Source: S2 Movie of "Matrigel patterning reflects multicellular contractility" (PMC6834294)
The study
The authors seed several cell types on a layer of Matrigel, a very soft extracellular matrix gel, film them by time-lapse microscopy, and use image analysis and a computational model to study the mechanics of cells on this substrate.

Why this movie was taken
It is one of a set of basic recordings, one per cell type, and shows untreated 3T3 mouse fibroblasts seeded on Matrigel at 1600 cells/mm2 (about 66% confluence). It is a single phase-contrast view with a 10x objective; there is no fluorescent marker, so grey levels come only from optical contrast. Fields in this study were often stitched from neighbouring images, and a faint vertical seam near the middle is probably such a join. The methods give one image every 10 min. The caption states 8 h duration, but the printed clock reads 0 h in the first usable frame and 6 h in the last; the clock appears to show whole hours. Scale bar 500 µm.

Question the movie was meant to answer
How, if at all, do the arrangement of the fibroblasts and the gel beneath them change during the hours after seeding?

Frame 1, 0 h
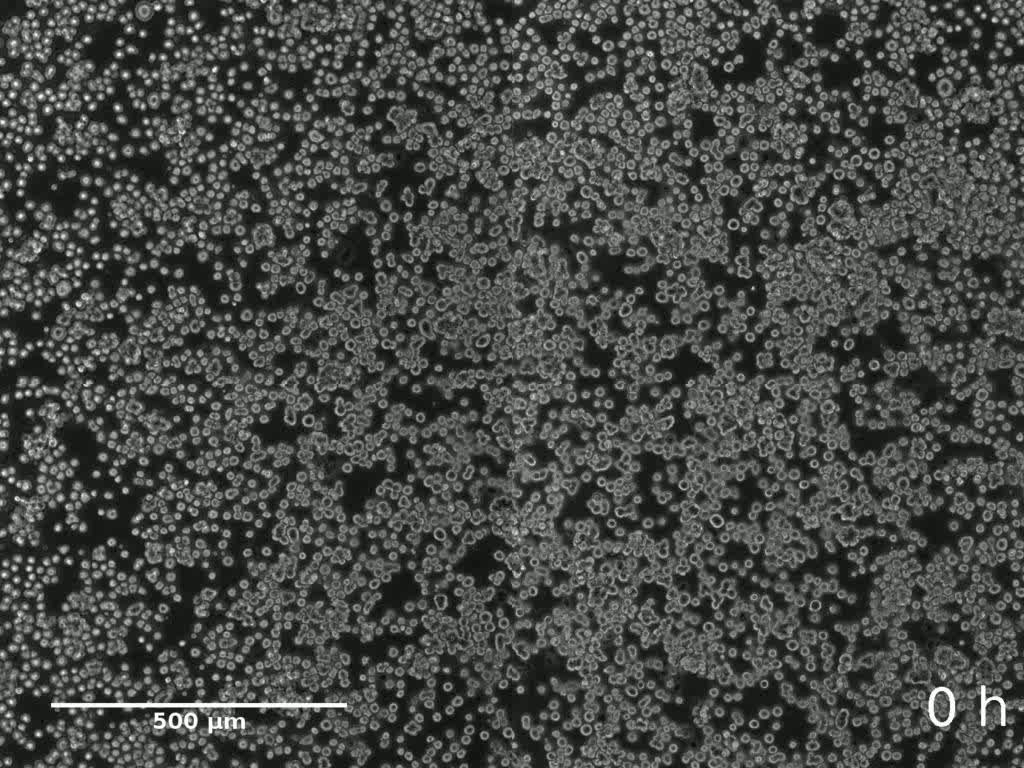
These 3T3 fibroblasts have only just settled on Matrigel and are still rounded, before any visible spreading or organisation. The system has two mechanical partners. The cells carry actomyosin that pulls through integrins, and the gel is a soft basement-membrane extract rich in laminin and collagen IV. On stiff plastic, fibroblasts typically flatten within hours because the substrate resists their pull. A layer this soft gives less resistance, so cells may stay rounder and the gel may deform, passing one cell's traction on to its neighbours. The recording asks whether cells stay dispersed, migrate into groups, or collectively drag the gel with them.

At this moment nearly every cell is a separate sphere roughly 15 µm across, with a refractile rim and no clear protrusions. The cells lie as a patchy near-monolayer, with small clumps and irregular bare gaps tens of micrometres or more wide. This unevenness probably reflects random settling and incomplete dissociation, since there has been little time for active sorting. Cells at one side show bright centres instead of rings, more likely a difference in focal height across the gel than a different cell state. The gel itself is transparent here, so its deformation must be inferred from coordinated cell displacement.

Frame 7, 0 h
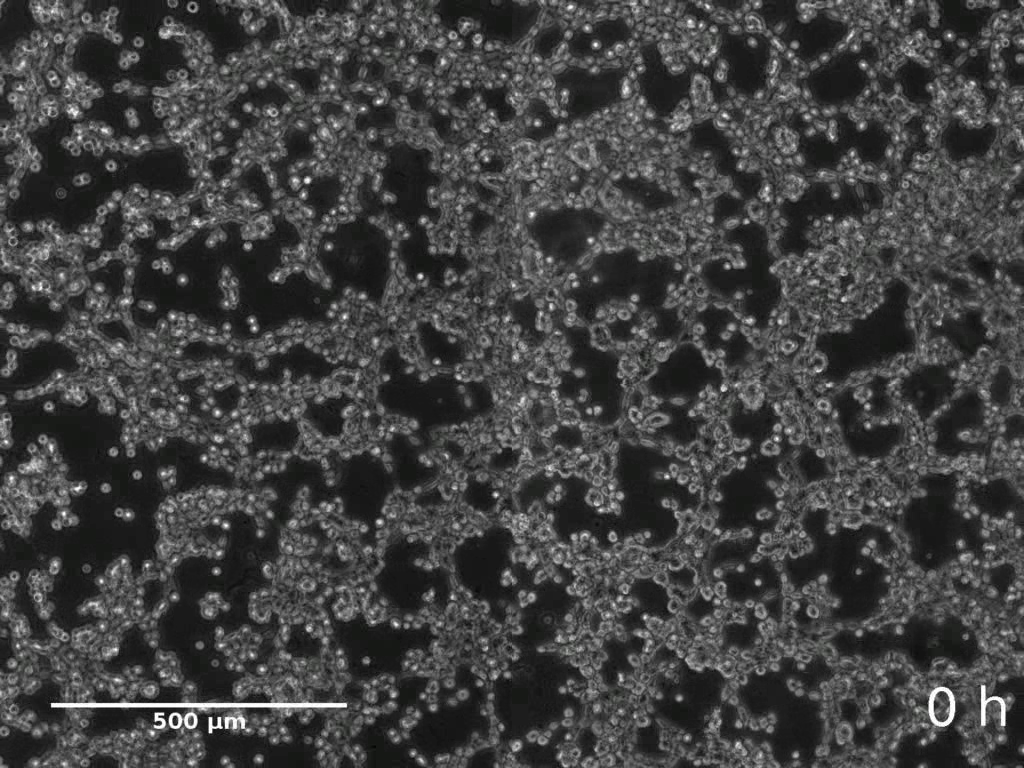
The fibroblasts have begun to pull together, turning a scattered layer into an open network while the clock still reads 0 h. Rearrangement is slight at first; then neighbouring cells draw into clumps and cords and the bare spaces merge into gaps often 100 µm or more across, with the sharpest change midway and slower consolidation afterward. The lag probably covers integrin attachment and the build-up of actomyosin tension.

Most cells remain compact, though some within the cords and bridges are now elongated. Gathering therefore precedes full spreading, as expected if cells find more grip on one another than on a soft gel. Whole groups shift together, which fits traction transmitted through cell contacts, through a deforming gel, or both. Single cells and small clusters left behind in the widening gaps suggest that connection to a group matters, and argue against the gel carrying every cell uniformly. Short-range crawling toward neighbours could also contribute; gel movement is still not directly visible.

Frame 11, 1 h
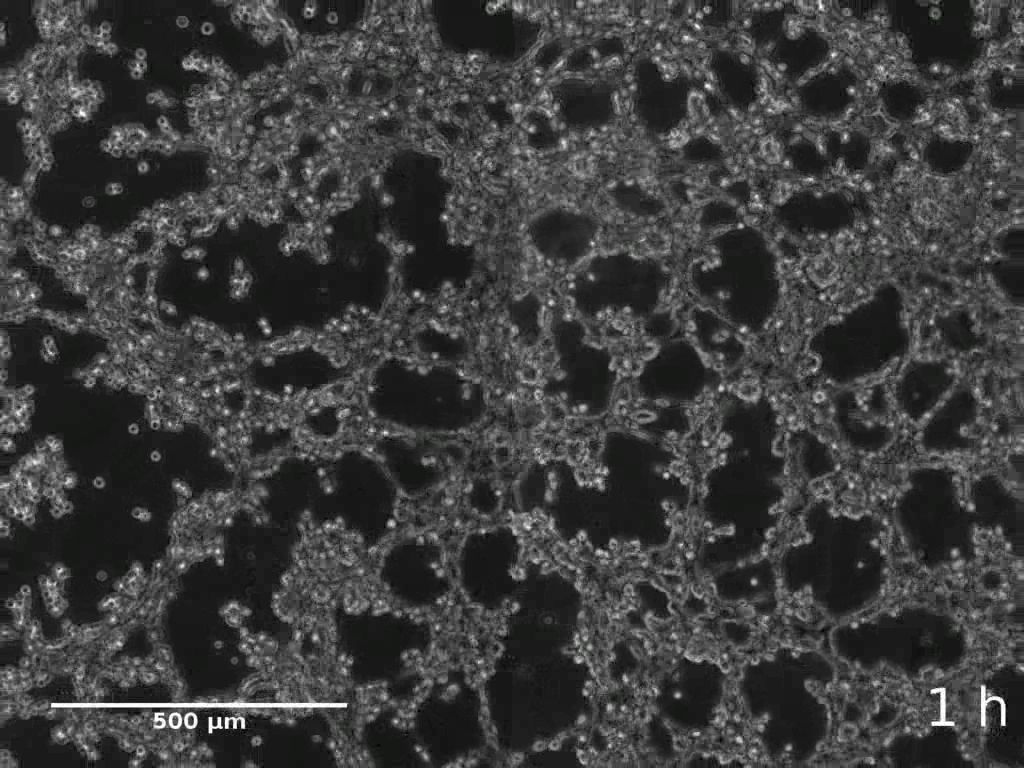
The fibroblast network is now contracting as a mechanically connected sheet, and the gel probably moves with it. On the left side, isolated round cells and a doublet inside the gaps travel about 55 µm toward the middle alongside the neighbouring cords, steadily and with no visible contacts or protrusions. A small cluster deeper in the network moves less than half as far. The upper right also draws inward, by about 35 to 50 µm toward the middle, while the middle and lower right shift only 10 to 20 µm, so this is neither stage drift nor one-way flow. Parallel transport of unconnected cells is best explained by cords dragging the soft matrix inward; flow in the medium or crawling is less likely. This weakens my earlier use of left-behind cells as evidence against carriage by the gel.

Side branches and loose chains meanwhile draw into the cords, and ragged gaps become rounder, lined by elongated cells. Actomyosin tension along these rims would smooth them in this way. Cells within the cords pack so closely that their outlines blur, probably through tighter cell contact and some spreading.

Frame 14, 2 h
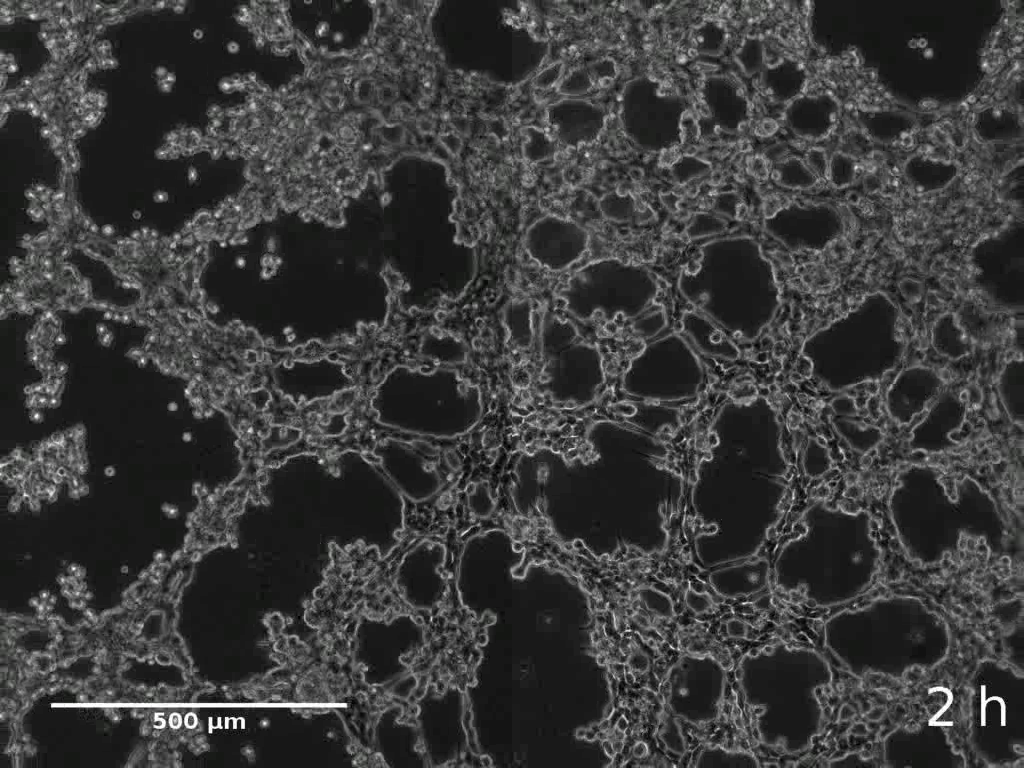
The fibroblasts keep contracting toward the interior from more than one side, as expected of a tensed sheet on a deformable gel. Unattached cells and cords on the left move inward by about 50 to 85 µm, and the upper right continues to descend by about 50 µm with unattached cells keeping pace in its gap. The middle hardly moves, so neither stage drift nor one-way flow explains this well; carriage by the gel gains support.

The strain is uneven. One large inner gap narrows from roughly 560 to 460 µm across its full width as its outer rim approaches a nearly fixed inner rim, while peripheral gaps widen and a bridge at the left thins. Cords also converge on a dense, star-shaped node, probably a local focus of actomyosin pull.

Smoother rims and elongated cells suggest further spreading under tension, though sharper focus exaggerates this. Fine straight streaks beside central cords could be thin protrusions or wrinkles in stressed gel; phase contrast cannot distinguish them.

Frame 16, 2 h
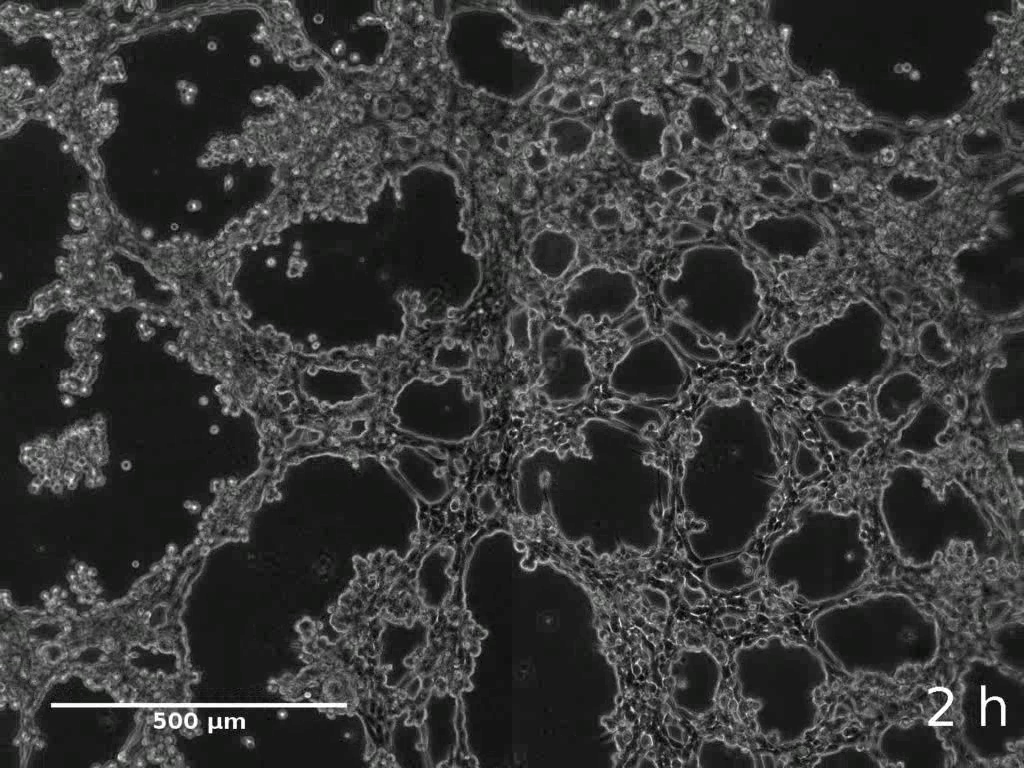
The fibroblast sheet now contracts toward its middle from the left, top and right, and good evidence that the gel moves too is a detached island of cells beyond the left edge. It slides inward about 40 µm without bridging to the network and with little change in outline. Round loners and a small cluster in nearby gaps travel about 45 to 60 µm in parallel, while a single cell beside the island, nearer the slow lower-left tissue, moves only about 30 µm. Unattached cells thus take on the speed of the tissue around them, as gel carriage predicts.

At one image per 10 min, this is roughly 2 to 3 µm/min, several times faster than the 0.26 to 0.40 µm/min measured for NIH3T3 fibroblasts crawling on polyacrylamide gels (PMC8637444). The right side shifts inward by 20 to 30 µm, and the top descends about 30 µm with its unattached cells.

Between these fronts the sheet is compressed: several small interior gaps shrink, and the large left gap narrows from about 460 to 410 µm against a nearly fixed inner rim. Peripheral bridges straighten into smooth cords, probably under actomyosin tension.

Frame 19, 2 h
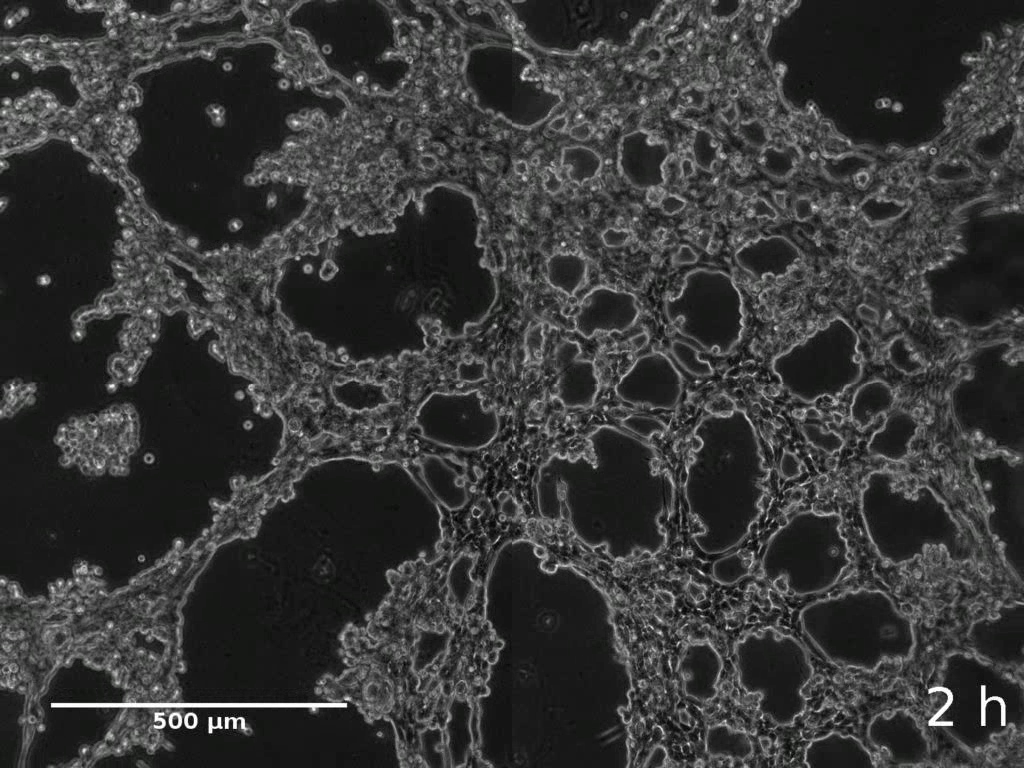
The fibroblast network keeps contracting at about the pace of the last interval, and its movement grows with distance from the middle, as in a gel being gathered across its whole width. The base of a side branch at the left travels about 95 µm and its tip about 80 µm, roughly 3 µm/min at 10 min per image, while the outer and inner rims of the large gap move about 70 and 25 µm, narrowing it from 410 to 365 µm. Gaps right of centre shrink too, as right and top edges advance 50 to 60 µm.

The detached island slides inward about 55 µm and becomes rounder and slightly more compact, probably through its own contractility. A free cell entering from beyond the left edge moves faster still, near 3 µm/min with nothing attached to it, so transport does not fade outside the network.

The lower-left junction barely moves, so the adjacent gap widens, suggesting local anchorage or opposing tension. One small cluster now has a thin strand to a gap rim, so direct pulling may contribute to its motion.

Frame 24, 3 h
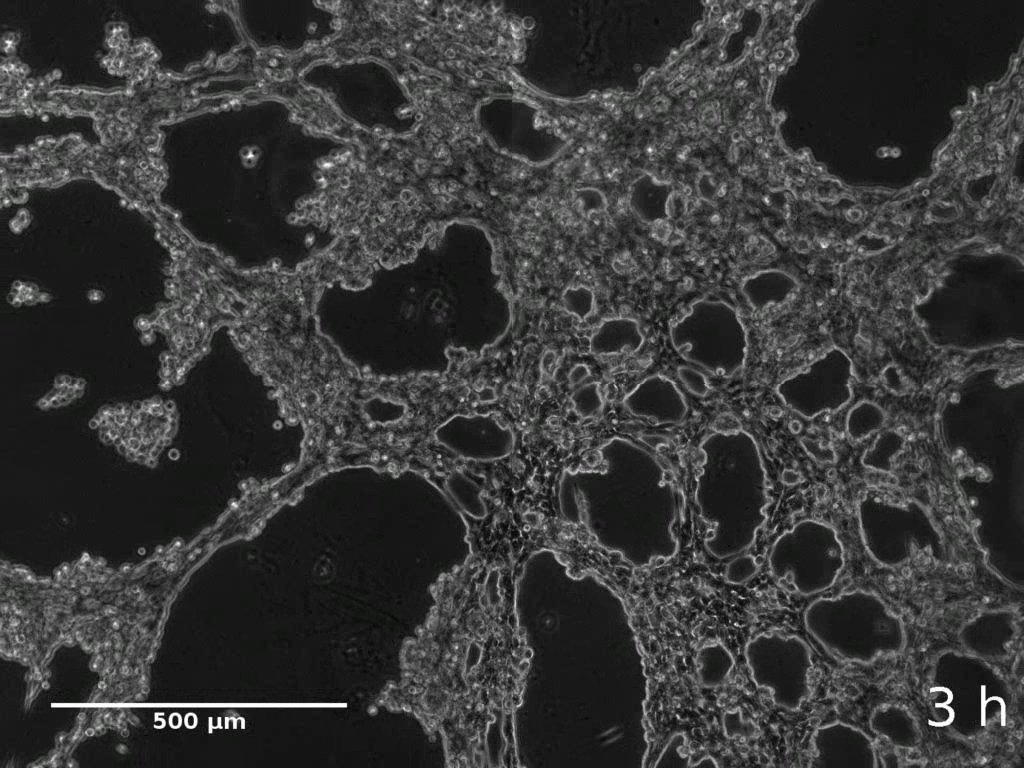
The fibroblast sheet is still gathering inward, but more slowly, at a typical 1.1 µm/min against about 1.5 before; the right edge nearly stalls sideways. Gel resistance or opposing pull from outside the field could explain this. The left side branch advances about 85 µm in 50 min, near 1.7 µm/min, and the detached island about 70 µm. Unattached cells still ride along: a three-cell cluster moves about 90 µm with its surrounding cords, and the upper-right doublet about 80 µm with its gap rim.

The gel itself now shows its motion. Faint texture on the bare surface of the lower-left gap slides toward the rim that is pulling away, by about 13 µm per image near that rim and almost nothing at the far side, a graded stretch. Several small interior gaps close, the large gap narrows from 365 to 320 µm, and the small cluster with the thin strand is absorbed into the rim.

The lower-left junction compacts, sealing its own small gaps, and its inner edge shifts outward about 50 µm. The thin cell strand below it stretches, then loses its far attachment near the end, so this corner was probably under opposing tension.

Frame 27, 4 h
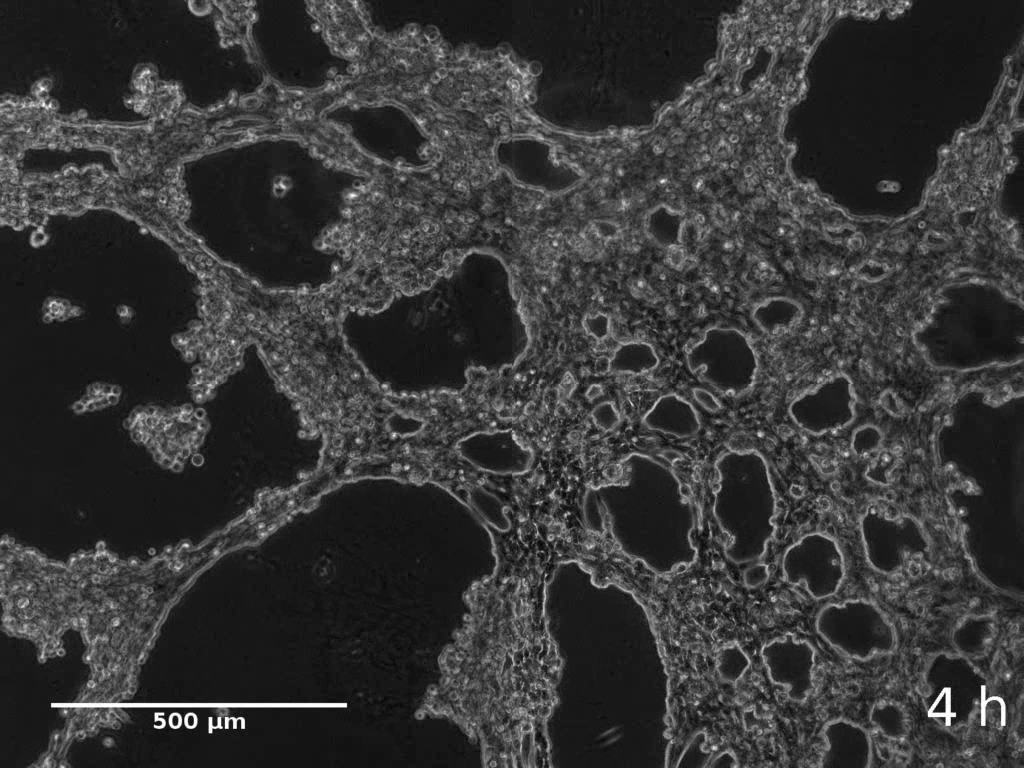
The fibroblast sheet gathers faster again, near 1.7 µm/min in the typical region, so the earlier slowing was not a lasting balance with gel resistance. Its fixed point now lies below and right of the middle, where gaps shift little while the left and top slide toward them. The star-shaped node and both rims of the large gap move with this flow (outer about 45 µm, inner about 30 µm), so that gap narrows only to about 305 µm, and my picture of a stationary middle no longer holds.

The left branch moves about 60 µm in 30 min, and the three-cell cluster about 75 µm. The detached island, its loose neighbours and the upper-right doublet each travel about 50 to 60 µm with little change in arrangement. Gel carriage now has direct support: texture on the bare gel of the lower-left gap moves with the receding inner rim at about 15 µm per image beside it, falling smoothly to zero toward the static junction.

Small gaps in the upper sheet close or shrink to slits, probably through compression and actomyosin-rich rims. The strand freed from the lower-left junction recoils about 90 µm into a stump, as a contractile strand would once its far end let go.

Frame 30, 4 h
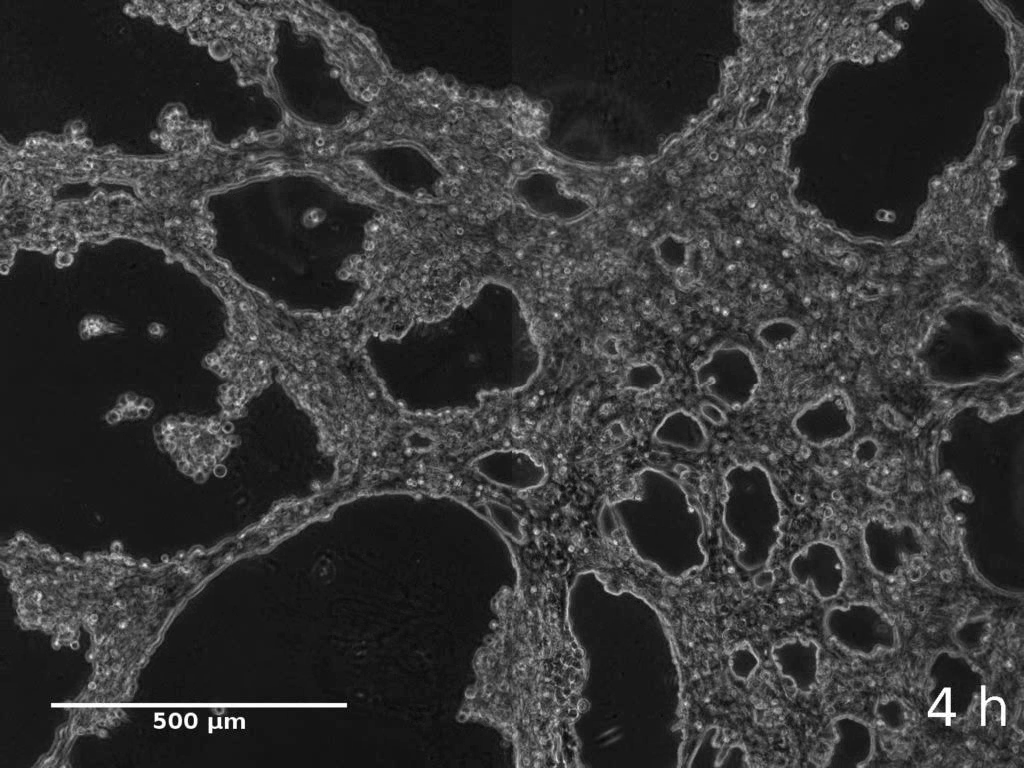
The fibroblast sheet keeps gathering toward its lower-right part at a steady pace, so actomyosin pull still outweighs gel resistance. The left branch advances about 55 to 60 µm in 30 min, near 2 µm/min, while gaps at the lower right shift only 15 to 20 µm. This gradient crowds the tissue between: small interior gaps shrink to slits or close, and the large gap narrows from about 305 to 285 µm.

The network now catches the detached island. The tip of the side branch reaches a cell on the island's corner, so the island stops being a free marker of gel motion. Other unattached cells still ride with their surroundings: the upper-right doublet descends about 50 µm with its gap rim, and the farthest loose cluster moves about 65 to 70 µm, its pointed side facing inward, so weak active crawling may add to carriage.

At the lower-left junction the stump of the detached strand retracts a further 35 µm or so while the inner rim stays nearly still. Recoil and local compaction therefore explain its outer edge drawing inward better than a rival centre still pulling there.

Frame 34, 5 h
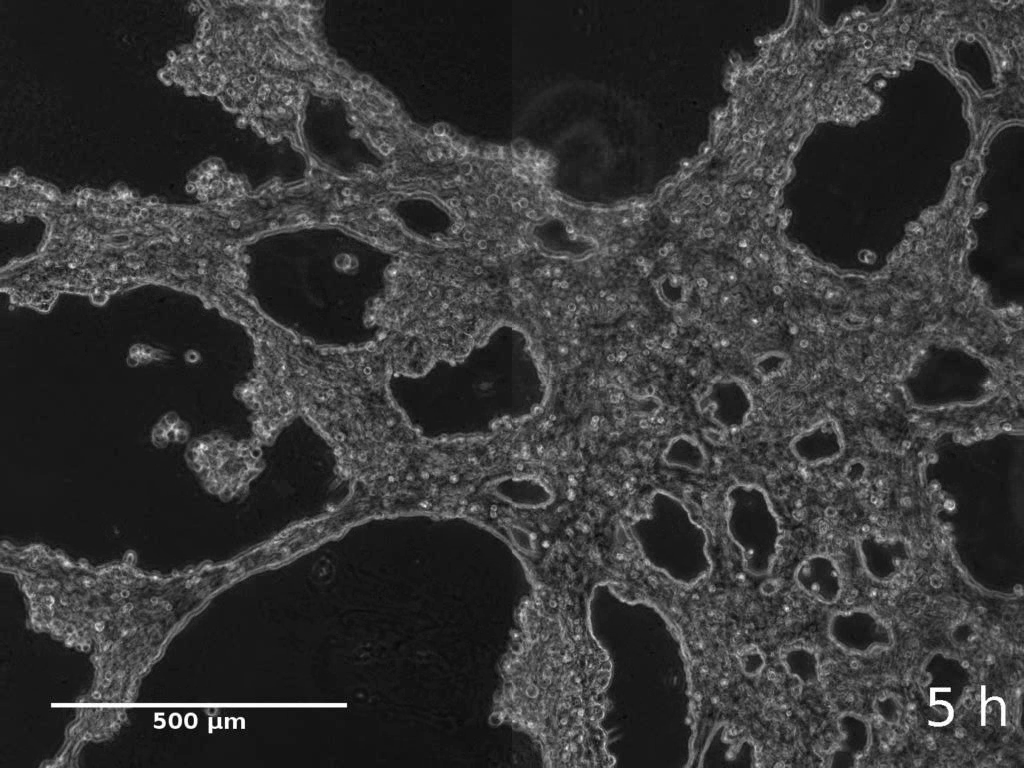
The fibroblast sheet is still gathering toward its nearly stationary lower-right part without clear slowing, so actomyosin pull still exceeds gel resistance. Over roughly 40 min the broad band at the far left moves about 100 µm and the side branch nearer the middle about 75 µm, while most lower-right gaps shift less than 20 µm. Between them the sheet is compressed: several small gaps close or shrink to slits, and the large gap narrows from about 285 to 250 µm. The island's contact with the side branch broadens, making it part of the network.

The upper-right gap gives a useful test of gel carriage. Its upper bud descends about 100 µm and its lower rim about 65 µm, while the unattached doublet moves about 75 µm, an intermediate shift expected if it rides on gel being compressed between the rims.

Beyond the left edge, the pointed cluster closes on the single cell ahead, their spacing falling by about 20 µm as fine streaks reach toward that cell. These could be protrusions or gel wrinkles, so local traction probably adds to carriage. A nearby loose cluster rounds up, probably as its cells tighten their mutual contacts.

